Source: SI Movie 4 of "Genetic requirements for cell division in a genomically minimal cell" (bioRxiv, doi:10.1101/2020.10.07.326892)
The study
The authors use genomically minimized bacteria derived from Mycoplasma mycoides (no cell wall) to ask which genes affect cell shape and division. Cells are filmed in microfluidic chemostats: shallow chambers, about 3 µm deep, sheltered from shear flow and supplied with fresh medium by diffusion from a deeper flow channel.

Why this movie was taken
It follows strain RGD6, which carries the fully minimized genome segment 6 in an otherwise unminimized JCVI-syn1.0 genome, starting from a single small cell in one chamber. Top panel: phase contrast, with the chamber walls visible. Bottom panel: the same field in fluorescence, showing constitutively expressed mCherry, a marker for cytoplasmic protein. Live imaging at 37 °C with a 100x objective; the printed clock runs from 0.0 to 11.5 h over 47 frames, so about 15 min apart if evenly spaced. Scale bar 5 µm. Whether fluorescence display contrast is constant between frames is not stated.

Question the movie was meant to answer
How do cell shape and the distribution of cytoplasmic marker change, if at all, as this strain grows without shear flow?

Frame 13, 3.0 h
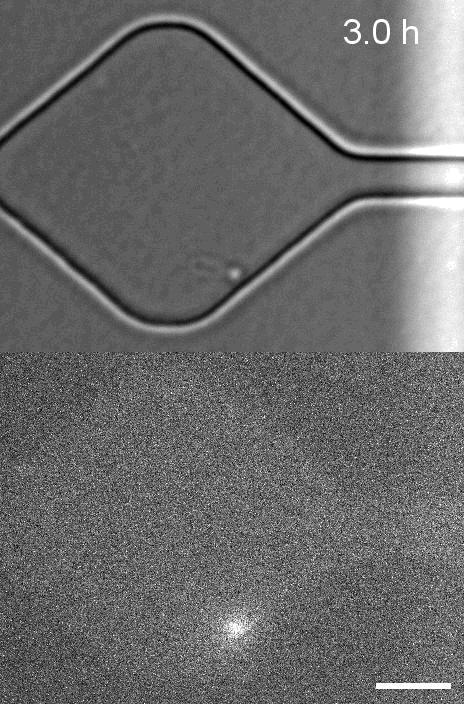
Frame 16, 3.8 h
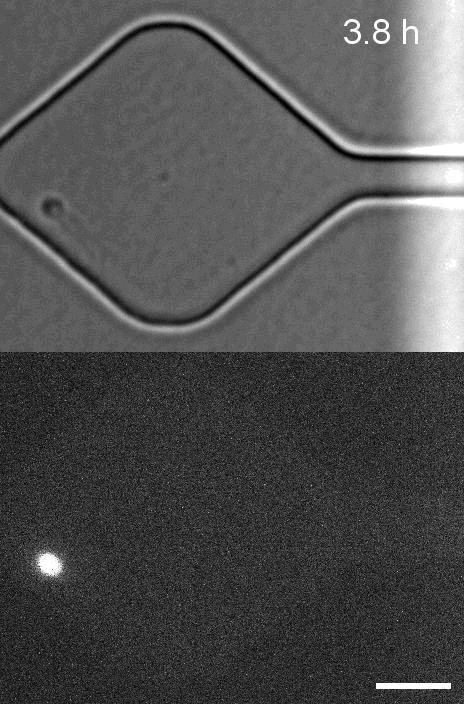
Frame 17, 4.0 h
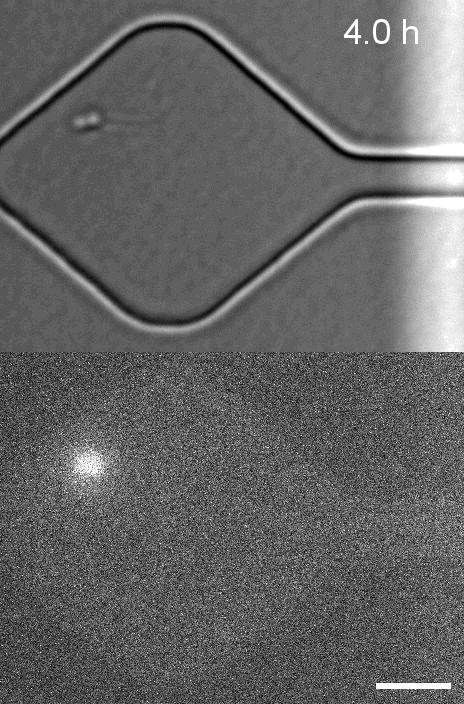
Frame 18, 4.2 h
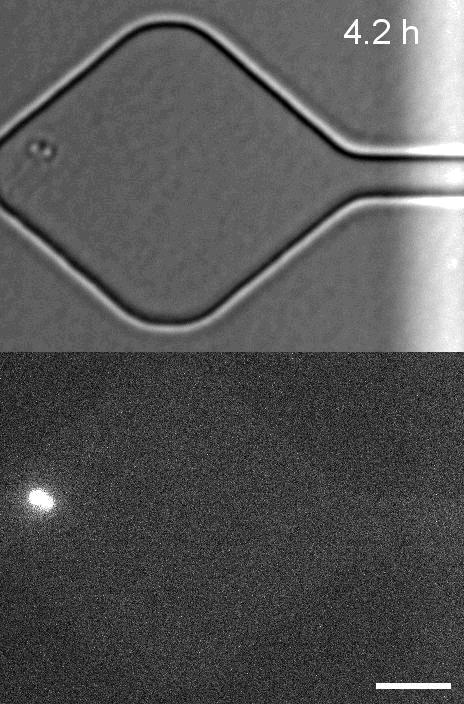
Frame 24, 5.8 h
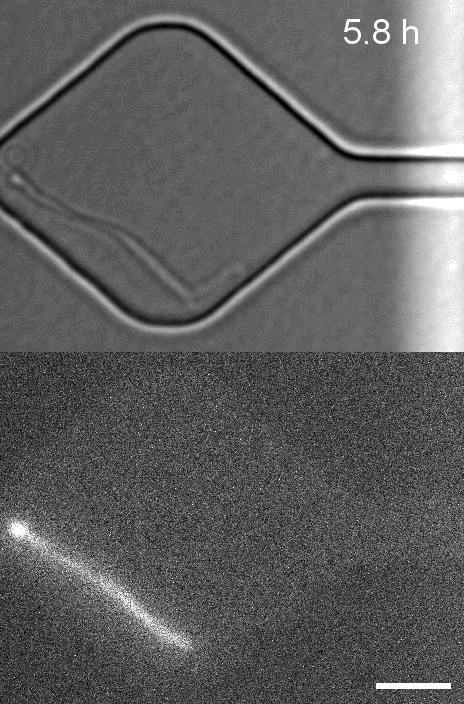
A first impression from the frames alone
The filament may arise from an unsevered division bridge that lengthens as its two end lobes drain into it. The frames show a two-lobed body at 4.0-4.2 h, a spread body with two bright parts at 4.8 h, a dumbbell with two mCherry-rich bulbs joined by a thinner strand at 5.2 h, and a thread with one end bulb at 5.5-5.8 h. This order fits a division that began as two lobes but failed at abscission, so the link elongated and took in cytoplasm from both lobes. That differs from simple rod-like elongation of an undivided cell. Total mCherry rose only about a tenth from 5.2 to 5.5 h while length rose about 80%, so much of this step is probably reshaping of existing cytoplasm. The link to abscission and to genes lost from segment 6 is inference. Blur and saturation could hide a septum, and the body may simply have been bent.

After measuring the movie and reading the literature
Lumpy cell stretches into thread faster than growth
In the one founder filmed, this stripped-down bacterium passed through a two-lobed and then a bulb-ended shape that showed no visible break, and then lengthened faster than it gained cytoplasm, but the movie cannot show that the thread began as a failed division bridge.

The tests that would decide the division-bridge reading (photobleaching across the link, a septum or Z-ring marker, faster frames, gene restoration) cannot be run on this movie, and everything below rests on one founder. Two counts go against the stated sequence: only 1 of 2 bulbs clearly drains, and most of the mCherry is already in the strand when bulbs are first clear.

The shapes themselves are largely real. Two phase lobes lie 0.90 um apart at 4.0 h and 2.5 um apart at 4.75 h; at 5.25 h two bulbs cap a narrower strand with no break in mCherry. A simulated uniform tube on the same path shows no end bulbs, so bending alone does not explain them. But the body looks single at 4.5 h, and a weak third peak or bead lies between the lobes at 4.75-5.25 h.

The first reader's figure of a tenth more mCherry for about 80% more length reproduces (+9% to +11%, +75%), yet scatter of 16-21% makes that step uninformative. Over 4.75-6.25 h length rose 6.0-fold while mCherry rose about 3-fold, in 6 of 6 measurement settings. This is weaker than my first comparison: doubling times are 0.52 h against 0.89-1.33 h, and from 5.25 h on the mCherry rate depends heavily on the setting. So growth supplies much of the new length and reshaping the rest. Lengthening continues well after the one clear bulb loss.

I favour undivided growth followed by tube formation (0.5) over a drained bridge (0.25) or a pearled filament (0.2). Seen: connection, lobes, and length outpacing mCherry. Untested: any role of excess membrane, abscission, ftsZ or other segment 6 genes. An mCherry-poor outline beside the cell is measurable at 3.75-4.25 h, before the paper's marked vesicles; an earlier start is by eye only, and the test also fires on 2 of 9 early frames.

The paper reports the filament, end vesicles and no scission, and invokes L-form extrusion-resolution. Fig 3A shows the bulb-ended cell without comment; Figs 4 and S1 add no founder; Fig S2 shows spaced nucleoids. The nearest opened paper is PMC5390494, where an L-form tube becomes a linked chain. What remains new is a lobed, bulb-ended stage measured in one RGD6 cell. No other movie opened (0 of 5) isolates a founder, though bulb- or bead-ended threads appear in 3 of 5.

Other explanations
(A) First reader: failed abscission, link lengthening as both lobes drain. Its needed tests (photobleaching across the link, septum or Z-ring marker, faster frames, gene restoration) cannot be run here. FOR: lobes 0.9 um apart precede the strand; no mCherry gap; one bulb loses about 850 units, a large part of the strand's gain of roughly 1,400 (my arithmetic from a check, bulbs clipped). AGAINST: 1 of 2 bulbs persists; middle bead; most mCherry is already in the strand; lengthening outlasts draining; the lobed body at 4.0-4.25 h has about 4-5x the founder's mCherry, so it is not simply a first division. A link that began at abscission and then grew is not excluded. Probability 0.25. (B) Pearled multi-unit filament, beads about 1.2-1.4 um apart. FOR: middle bead; spaced nucleoids in RGD6 filaments in Fig S2A. AGAINST: spacing rests on one or two frames; phase ripples can be optical. Probability 0.2. (C) Simple bent rod, bulbs from focus. FOR: tumbling, bending and focus changes are real. AGAINST: a simulated uniform tube on the same path stays flat, while the 5.25 h ends stand about 1.6x and 1.4x above it and one is about twice as wide. Probability 0.05.

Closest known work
Nearest: PMC5390494 (opened in passages), B. subtilis L-form that grows, puts out a long tube, and resolves it into a chain still joined by tiny connections, with raised surface to volume. Same: wall-less growth, tube, persisting links. Differs: tube from a roughly round cell, not a lobed body with end bulbs; another organism. Left as new: the lobed and bulb-ended stage in one RGD6 founder, with length and mCherry measured together. PMC4244569 (opened in passages): blebbing and tubulation without FtsZ in several L-forms. PMC8475190 (opened in passages): M. genitalium mraZ mutant, elongated cells stuck in cytokinesis (1.65 against 1.12 um); stalled division with elongation in a mycoplasma, but by scanning EM, another gene, no long thread. PMC5607218 (abstract only): Caulobacter ftsE chains with skinny links; walled. PMC5123018 (abstract only): Listeria L-form pearling. The peer-reviewed version of the source was not found by search.

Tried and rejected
My own earlier comparison of length over 1.5 h with mCherry over the whole movie (1.18-1.36 h): replaced by the same-window test, which gives a smaller difference. Single-step mCherry balance from 5.25 to 5.5 h: scatter exceeds the change. Skeleton lengths in a check: wrong scale (11.4 px/um), redone in a check. A check failed on a script error. Septum at 4.0-4.25 h: one frame defocused, the next clipped, so absence means nothing. Equivalent founders in Movies 2 and 5: too crowded and tumbling. Dating the early outline to 2.5-3 h: not supported by the ring test beyond the eye.

